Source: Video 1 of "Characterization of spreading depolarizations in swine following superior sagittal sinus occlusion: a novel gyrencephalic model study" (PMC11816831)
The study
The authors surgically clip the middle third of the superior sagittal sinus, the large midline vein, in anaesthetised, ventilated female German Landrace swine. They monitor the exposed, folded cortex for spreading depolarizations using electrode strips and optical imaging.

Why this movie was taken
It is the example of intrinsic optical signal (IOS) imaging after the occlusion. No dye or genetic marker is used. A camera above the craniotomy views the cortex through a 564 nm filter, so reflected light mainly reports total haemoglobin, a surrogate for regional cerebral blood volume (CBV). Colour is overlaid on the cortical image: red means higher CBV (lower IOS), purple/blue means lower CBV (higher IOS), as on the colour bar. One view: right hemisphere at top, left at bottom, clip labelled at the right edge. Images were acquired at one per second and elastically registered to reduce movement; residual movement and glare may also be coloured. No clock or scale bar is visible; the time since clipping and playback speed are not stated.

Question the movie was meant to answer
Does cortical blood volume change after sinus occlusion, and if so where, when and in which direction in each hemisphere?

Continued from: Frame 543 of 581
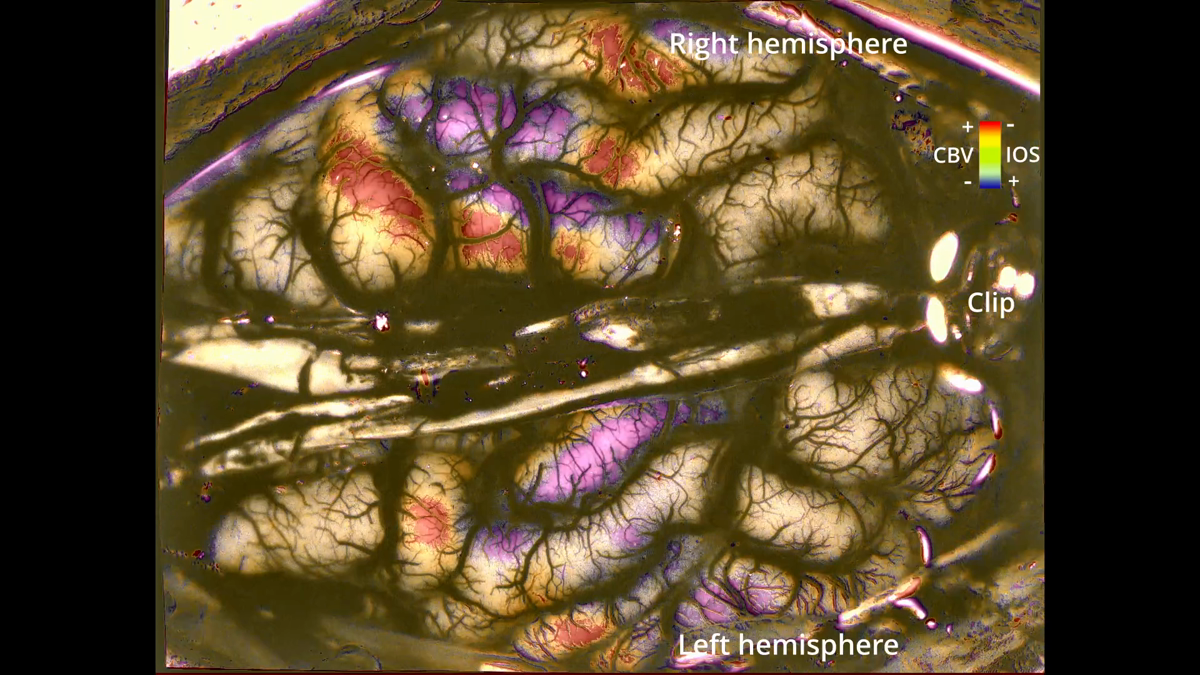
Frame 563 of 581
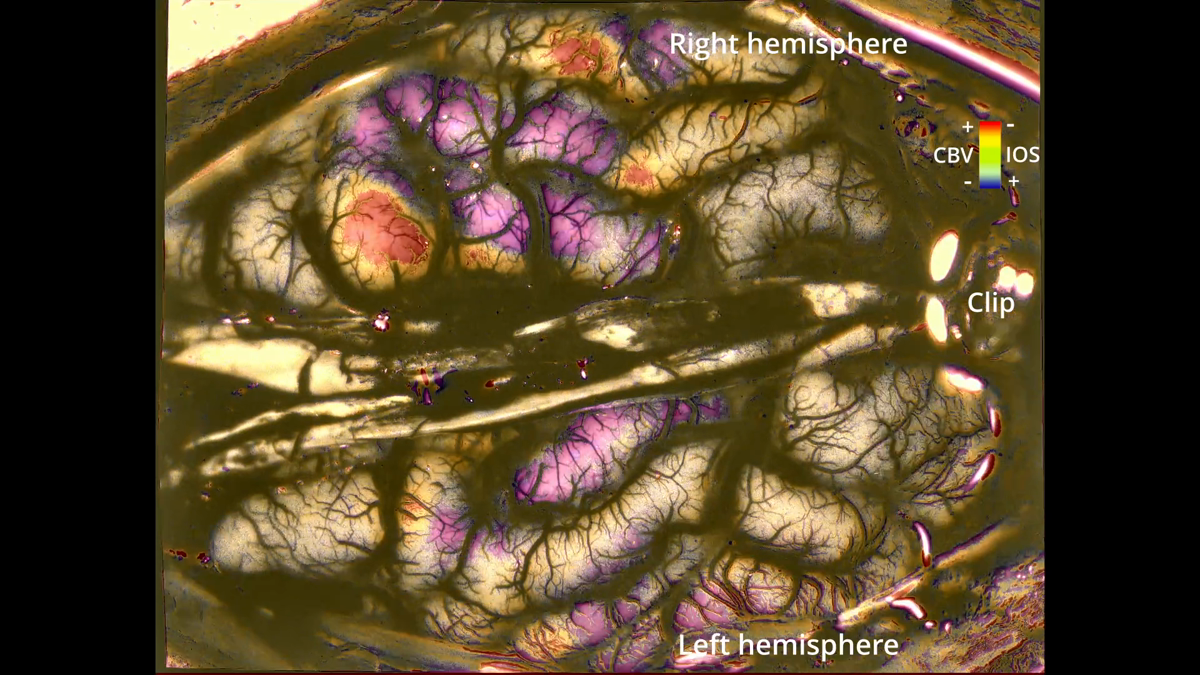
On the right, the low-volume phase now overtakes most of the wave's territory, leaving one strong front. Constriction probably spreads outward from the core, because the parenchyma loses blood toward the clip, across both small gyri and onto the lateral end of the large gyrus farther away. On that large gyrus, hyperaemia keeps moving toward the midline as a rounded patch. The small gyrus keeps only a faint medial margin of raised volume, and its neighbour keeps none. On the long gyrus, the clip-directed front keeps advancing with low volume behind it, but its patch shrinks, while the clip half ahead gains volume mildly and all at once. That half carried an earlier wave and may be partly refractory, or its vessels may simply respond less. On the most lateral gyrus, the patch shrinks as it moves on and its wake spreads into the vessel-rich tissue it has left.

On the left, the focus beyond the long gyrus fades as its side facing that gyrus falls below reference, so the near-stationary front I described is now followed by a wake. Outer hyperaemia also largely reverses, though vessel-edge motion blurs it. The gyrus nearer the midline stays low, with slight recovery along its lateral side.

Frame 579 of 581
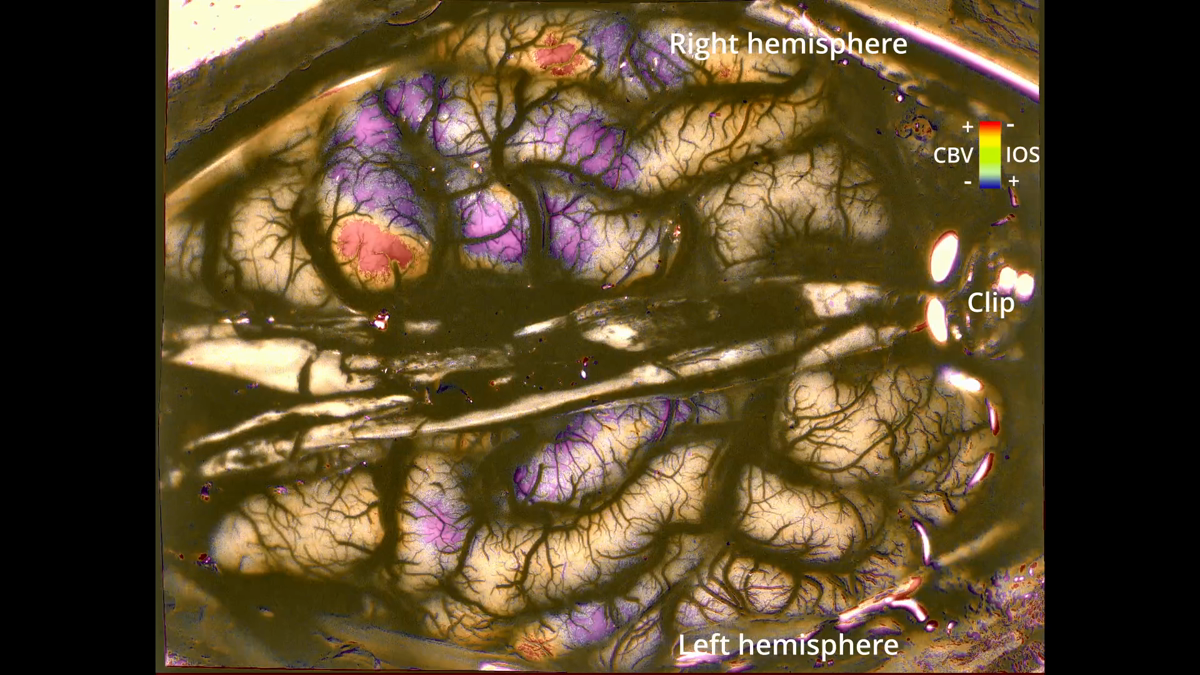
The right-hemisphere wave is running out of visible cortex to invade, and the tissue it crossed first is beginning to recover. On the large gyrus far from the clip, hyperaemia shrinks against the midline margin while low volume advances behind it, as arterioles probably constrict in the order that cells depolarized. On the long gyrus, the strong clip-directed patch disappears about halfway along, but the low-volume edge keeps moving toward the clip and the clip half ahead stays mildly raised. The wave may therefore be continuing with a weaker vascular response, may be failing in partly refractory cells, or may be passing into a sulcus; the movie ends before low volume could show which. Low volume fades around the core and on the clip side of the small gyrus's neighbour, suggesting that vessels there are relaxing. On the most lateral gyrus, the patch moves farther from the clip and its wake widens.

On the left, hyperaemia beyond the long gyrus gives way to low volume, and the gyrus nearer the midline regains blood from its lateral side. A small outer patch persists and shifts away from the clip, so the reversal I described there was incomplete. Both clip gyri stay quiet, so the sinus block has not produced fixed low volume there.

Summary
Neurons and glia probably lose their ion gradients in waves passing from cell to cell through grey matter. Vessels then respond in sequence: blood volume rises at the front, falls behind it, and recovers. Times are frame numbers, as no clock is shown.

At frame 1 the sinus is already clipped and the right gyrus nearest the clip holds a hyperaemic band, which fades, then refills from about 39. The left one begins near frame 9. Both have passed mainly into low volume by 129, and recover in order of arrival by about 255–329; the left outer corner stays deeply low until about 230. A second, local event affects the right gyrus (about 172–255).

Activity then moves to other gyri. From about 335–360, fronts enter the left gyrus lateral to the clip gyrus and the right long gyrus, then surface in successive gyri (388–495). On the right, a wave radiates from a shared core across several gyri (495–563), while a separate front travels along the most lateral gyrus away from the clip (about 483–579). By 579 low volume covers much of that territory and the earliest tissue is recovering, but a few fronts persist. The clip gyri stay near reference.

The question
Blood volume changes after occlusion in both hemispheres, and in both directions: a local rise, then a fall, then at least partial recovery. It starts in the gyri nearest the clip (frames 1–161), then appears in left lateral, long and medial gyri (about 335–579) and across right gyri farther from the clip (about 350–579, strongest after 495). Weak, stationary rises also come and go on the right between about 155 and 335; these may be venous filling or drift. The hemispheres run similar sequences out of step.

The movie answers where, order and direction clearly, but the whole question only partly. It has no pre-clip period, control, clock or scale, so it cannot show that occlusion caused the waves, give their latency, or test their speed against the 3–9 mm/min measured in pig cortex [PMC6572820]. Volume is not flow, and depolarization needs the electrode recordings. In the study's companion speckle movie, a flow rise likewise appears first in the gyrus nearest the clip and then in gyri farther away, which supports a moving hyperaemia.

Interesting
1. Waves seem to pass between gyri through hidden sulcal walls, because facing banks fill in sequence on the left (388–449, 469–543) and on the right, from the long gyrus's tip to the most lateral gyrus (379–415), where the banks also lose volume in the same order. Separate origins remain possible. Confidence is moderate; depth electrodes or potassium sensors in the sulci would test it.

2. The clip gyri recover with the clip apparently in place and stay near reference at 579. Collateral drainage and intact arterial supply may be enough there, with brief constriction or cell swelling causing the low phase. Recovery of volume is clear, but its mechanism is uncertain. Laser speckle flowmetry, tissue oxygen and multiwavelength imaging could separate flow, volume and scattering.

3. Tissue may differ in readiness for another wave. The far edge of the right clip gyrus responds strongly twice, about 120 frames apart, yet the second event stays local. The clip end of the most lateral gyrus shows a spot (403–415) and then a front beside it by about 489. By contrast, the long gyrus's clip half, which carried a wave near 379, shows only a mild rise as the next front approaches (543–579). Refractoriness may be patchy, but a weaker vascular response would look the same, and low volume is still advancing there when the movie ends. Confidence is low; timed paired potassium stimuli with electrode recording would measure it.

